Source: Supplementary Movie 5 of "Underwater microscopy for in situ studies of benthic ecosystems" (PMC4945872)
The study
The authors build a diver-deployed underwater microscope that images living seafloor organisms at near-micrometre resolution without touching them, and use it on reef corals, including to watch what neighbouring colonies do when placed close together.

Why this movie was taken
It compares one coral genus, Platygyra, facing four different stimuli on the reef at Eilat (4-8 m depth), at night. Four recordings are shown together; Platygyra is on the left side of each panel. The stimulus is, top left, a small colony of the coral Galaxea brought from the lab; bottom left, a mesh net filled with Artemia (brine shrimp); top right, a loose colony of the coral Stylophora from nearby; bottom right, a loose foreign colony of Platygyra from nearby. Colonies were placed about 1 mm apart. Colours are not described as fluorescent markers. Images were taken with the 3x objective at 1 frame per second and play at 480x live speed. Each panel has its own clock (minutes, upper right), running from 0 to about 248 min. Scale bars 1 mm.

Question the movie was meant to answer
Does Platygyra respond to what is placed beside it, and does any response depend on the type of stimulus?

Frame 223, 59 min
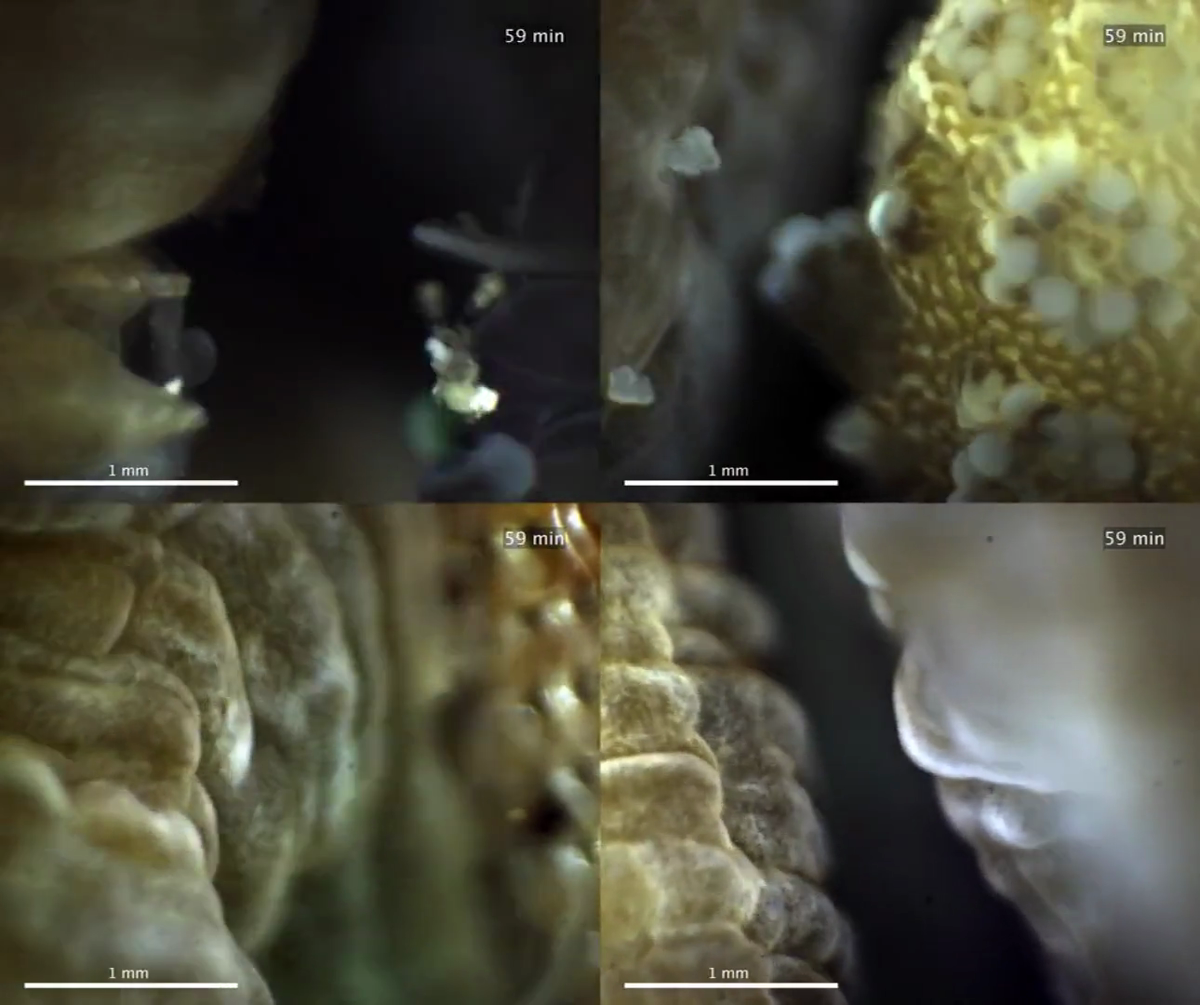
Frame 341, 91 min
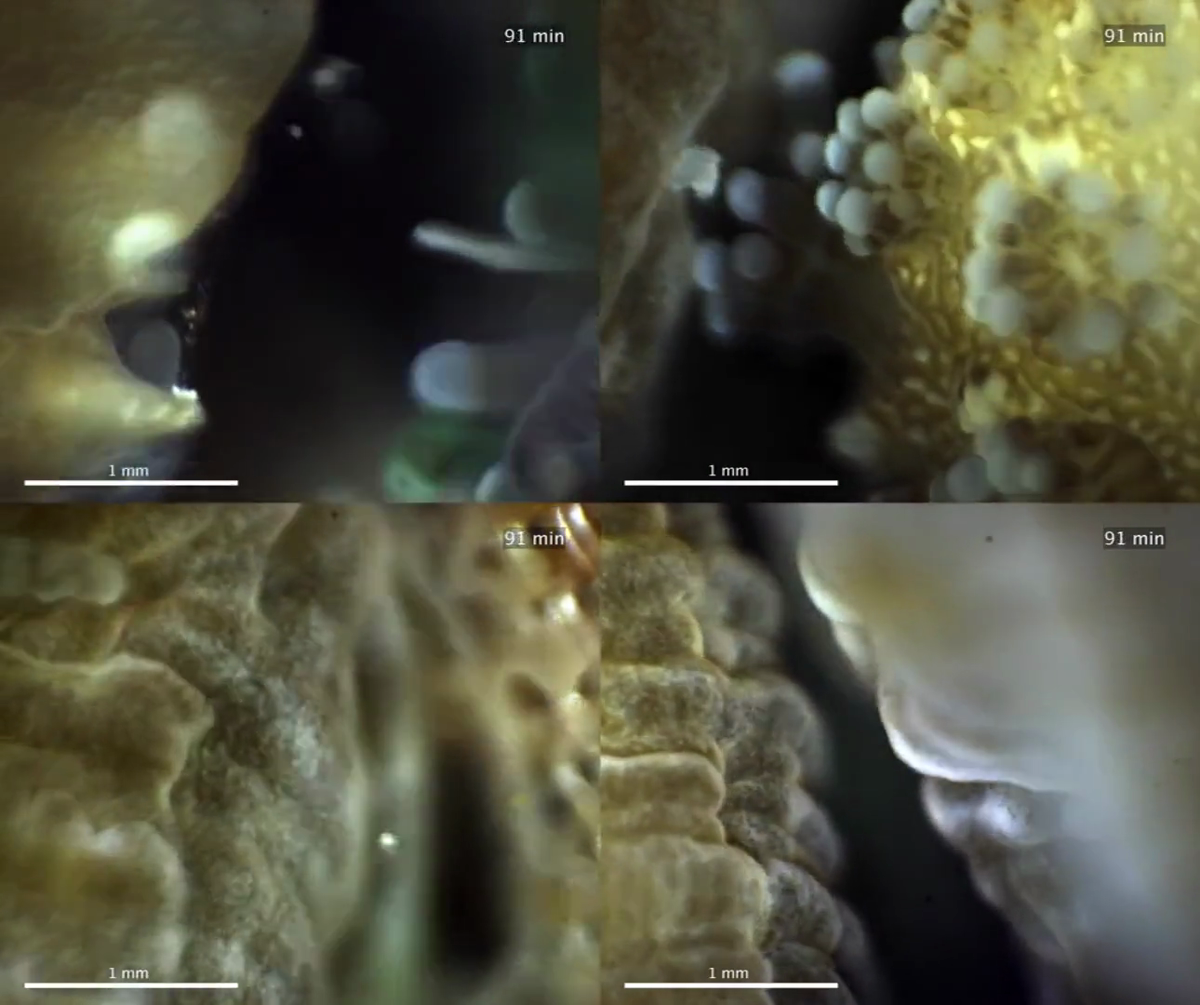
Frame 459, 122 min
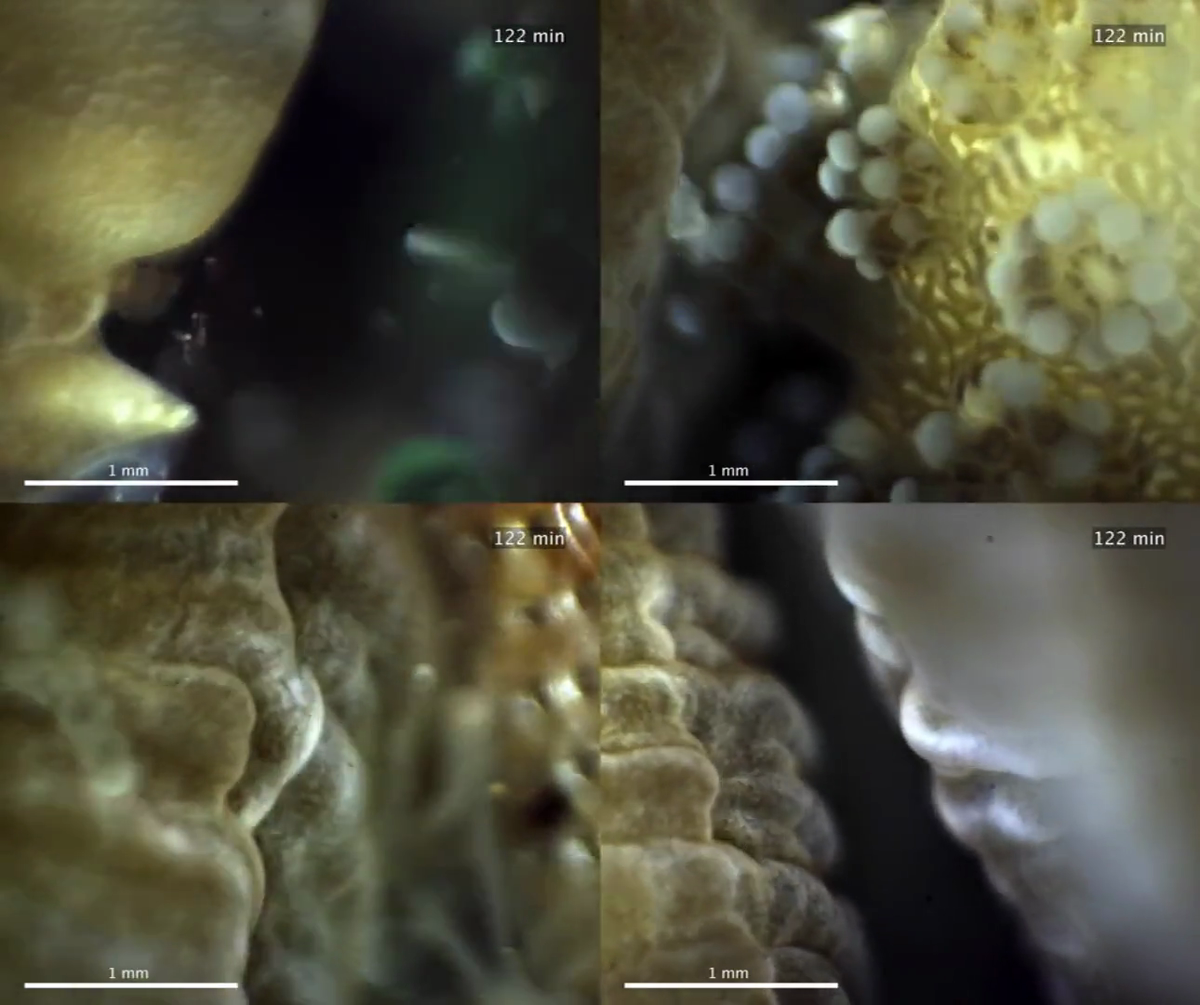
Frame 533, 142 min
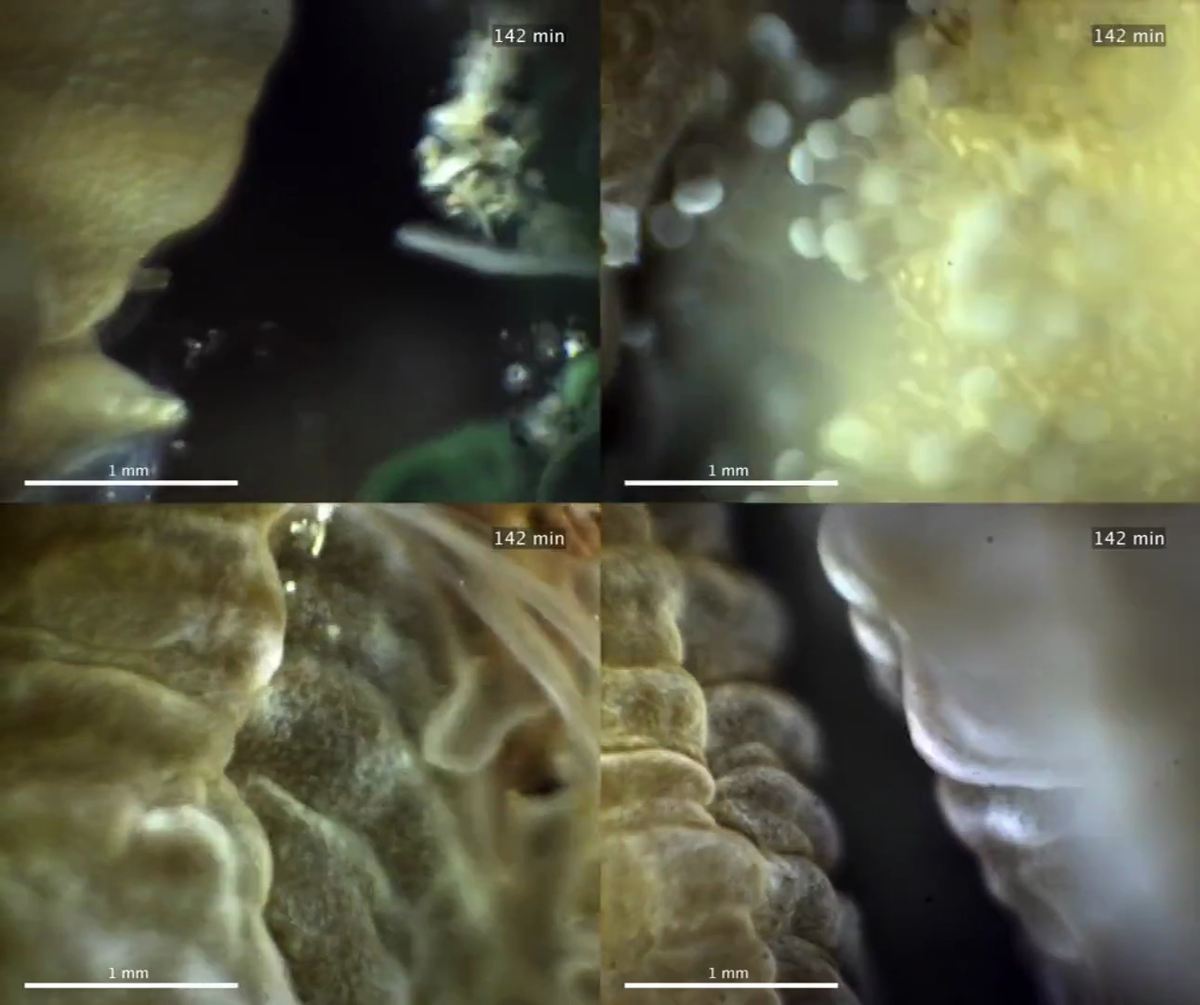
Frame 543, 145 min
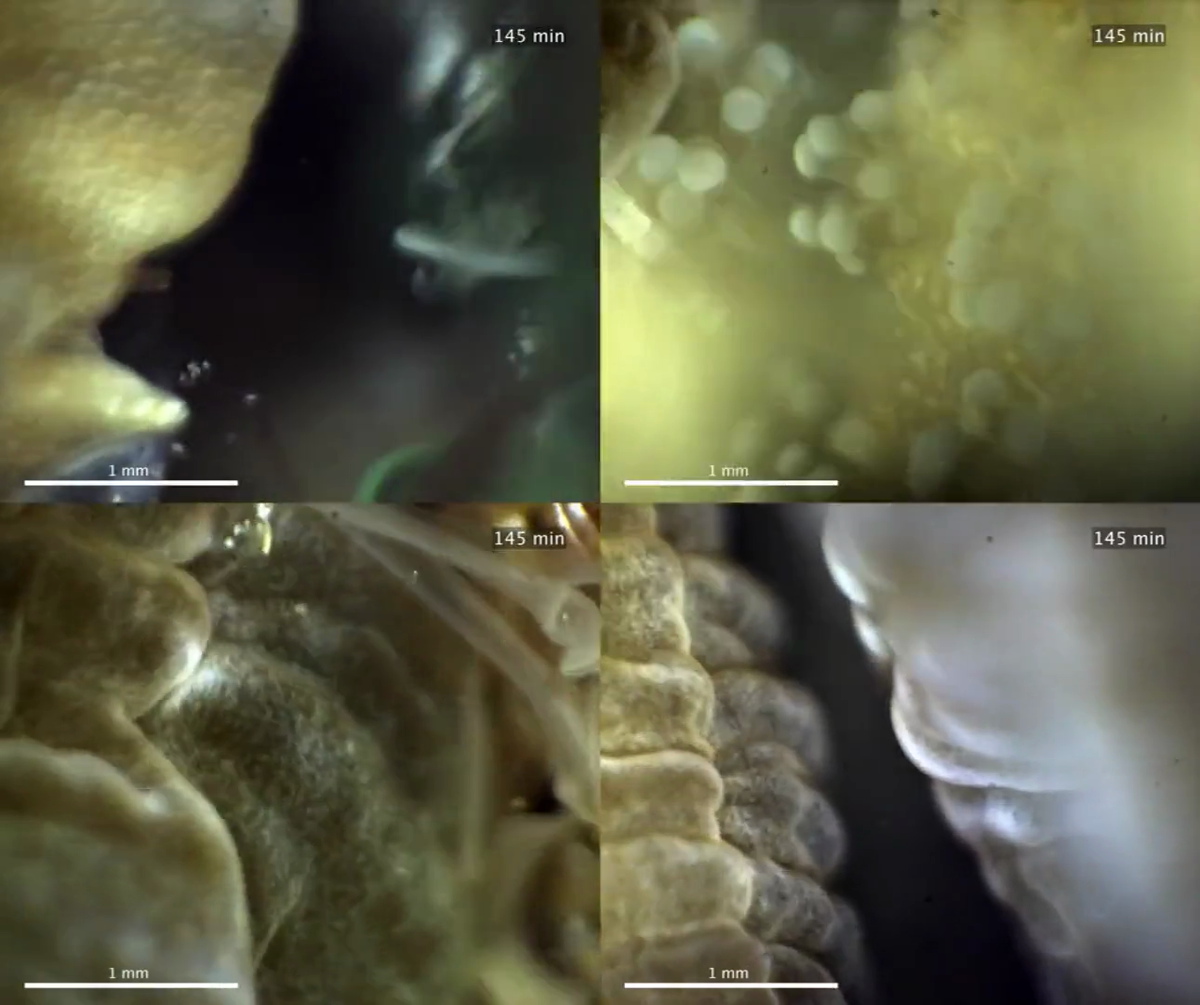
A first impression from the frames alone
Extensions toward caged prey recur roughly every half hour. By the times in my notes, bouts of tentacles, cords or sheets begin near 36-41, 71, 96, 126, 163 and 196 min, mostly with partial withdrawal between them. The spacing is about 25-40 min, although prey was present throughout. Corals are known to move gut fluid and extend or contract in cycles, so this could be an internal rhythm of inflation and eversion. It could also be repeated 'probe, fail to ingest, withdraw' behaviour against a mesh. The notes describe the bouts but not their spacing. After about 200 min cords stay on the mesh and the cycle seems to be lost. The rhythm is inference from few, hand-picked cycles.

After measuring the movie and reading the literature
Coral feeding threads return in irregular bouts
In one recording, a reef coral laid threads of tissue on a net of brine shrimp, mostly cleared them from the visible net three times in four hours and laid them down again, but frame-by-frame measurement does not support a half-hour rhythm.

There is no replicate colony and no empty net, so what follows describes one colony on one night.

Beside a net of brine shrimp, this Platygyra does not simply reach out once. Pale, translucent cords with looping ends come from the fold side, lie on the mesh, mostly disappear from it and come back, three times of three. The reader was right about recurrence. The half-hour rhythm is not supported.

I matched 30 patches of mesh in every decoded frame to their bare appearance, allowing for net drift. Cover reads zero on bare mesh and 0.72 when cords fill the end of the movie. It falls to 0.10, 0.12 and 0.07 near 58-70, 120-125 and 190-197 min, and rises after each. Clearing is not total: part of the upper mesh stays covered in the first two.

The claimed six onsets shrink on measurement. At 96 min cover does not rise, and 163 min is a rise within a period already half covered. The second onset slides from 71 to 106 min with the threshold; four bouts appear in 12 of 20 settings, and one setting does place an onset at 164. Against red noise there is no excess at 25-40 min (p 0.31-0.75). The test would usually find a strong 30-min cycle but miss a weak one. Fold movement, the proposed pump, shows no lagged relation to cover beyond chance. Three peaks about an hour apart, chosen afterwards, prove nothing.

In all 12 four-bout settings the three completed bouts lengthen, but three items fall in that order by chance one time in six. The advancing fold could also prolong contact. The net shifts at about 38 and 71 min, near the first two onsets, so a disturbance could have triggered those; no comparable shift accompanies the later clearings.

'Probe, fail, withdraw' fits poorly, since the authors say the colony digested some Artemia with its filaments. I favour irregular bouts of digestion outside the body. That the cords return into polyps, and why they leave, is untested.

Movie 4 appears to be a longer copy of the top-right panel, and its filaments are out in every late sampled frame. The Galaxea panel shows one slow withdrawal and return; the foreign Platygyra drew no extension.

The paper reports filament use on the net, not the bouts. The nearest case opened is an anemone that ejects and retracts defensive threads over 40-50 min. What remains is a modest new case of known behaviour.

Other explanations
1. Internal inflation/eversion rhythm near 30 min, about 7 %. For: the reader's six onsets are more even than random ones with a 15 min minimum gap (0.8 % of draws), but two of the six are not firm onsets, so the evenness lies in the choice. Against: no excess power; fold displacement irregular (median spacing 17.9 min, CV 0.64); lag correlation of cover with fold displacement -0.20 (p = 0.93) and with fold speed 0.37 at 3 min (p = 0.47), neither beyond chance. A weak rhythm would be missed.
2. Recurrence near 60 min, about 8 %. For: peaks 61 and 57 min apart. Against: three peaks, post hoc; clearings 57 and 73 min apart.
3. Probe, fail to ingest, withdraw, about 10 % as main cause. For: prey is behind mesh; withdrawals occur; ingestion is not visible. Against: authors report some Artemia digested; cover does not decline over time.
4. Surge or net shift, about 15 % as trigger of the first two bouts. For: the net steps 13 px near 38 min and 8 px near 71 min, at the first and possibly second onset; filaments may have pulled it, order unresolved. Against: no comparable step at the later clearings and returns.
5. Imaging artefact, under 3 % for the bouts. For: cover correlates with panel brightness (r = 0.75) and fold sharpness (r = -0.44). Against: pale cords themselves brighten the panel, and the bouts are visible by eye.

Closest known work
Nearest opened: PMC5322752 (passages). The anemone Exaiptasia ejects internal threads (acontia) and takes them back over 40-50 min, with reuse, proposed to be driven by body-cavity water pressure. Same: internal stinging/digestive threads put out and retracted over tens of minutes. Different: anemone, defensive, evoked by repeated poking. Left as new: repeated deployment and clearing in a stony coral facing prey, in 1 colony.
PMC4945872 (source, opened): same recording; reports filament digestion of netted Artemia, not the bouts.
PMC6488191 (keyword passages): corals eating sea slugs; returned passage not about filaments.
PMC12377810 and PMC3089635 (not opened, abstract openings): soft-coral tentacle pulsation; diel polyp expansion. Different organ or time scale.
Nine searches returned no paper seen to time repeated filament bouts in a stony coral. Much older coral aggression literature is outside this collection and was not examined.

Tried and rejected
(a) Mesh match with 6 px tolerance: net moves too far. (b) Spectrum and autocorrelation for 25-40 min on three traces, with power check: no signal, weak cycles undetectable. (c) Fold displacement and speed as pacemaker, with lags to 20 min and phase-shuffled nulls: nothing beyond chance. (d) Spacing near 60 min: three peaks. (e) Foreign-Platygyra fold traces: two methods disagree (36 and 25 min), unusable as control. (f) Movie 4 as replicate: same recording. (g) A firm 'four bouts' count: 12 of 20 settings only. (h) Pale-ridge trace: agrees on minima near 122 and 197 min but puts others at 39, 77, 100 and 147 min at light smoothing, so it does not independently confirm the 58-70 min clearing.

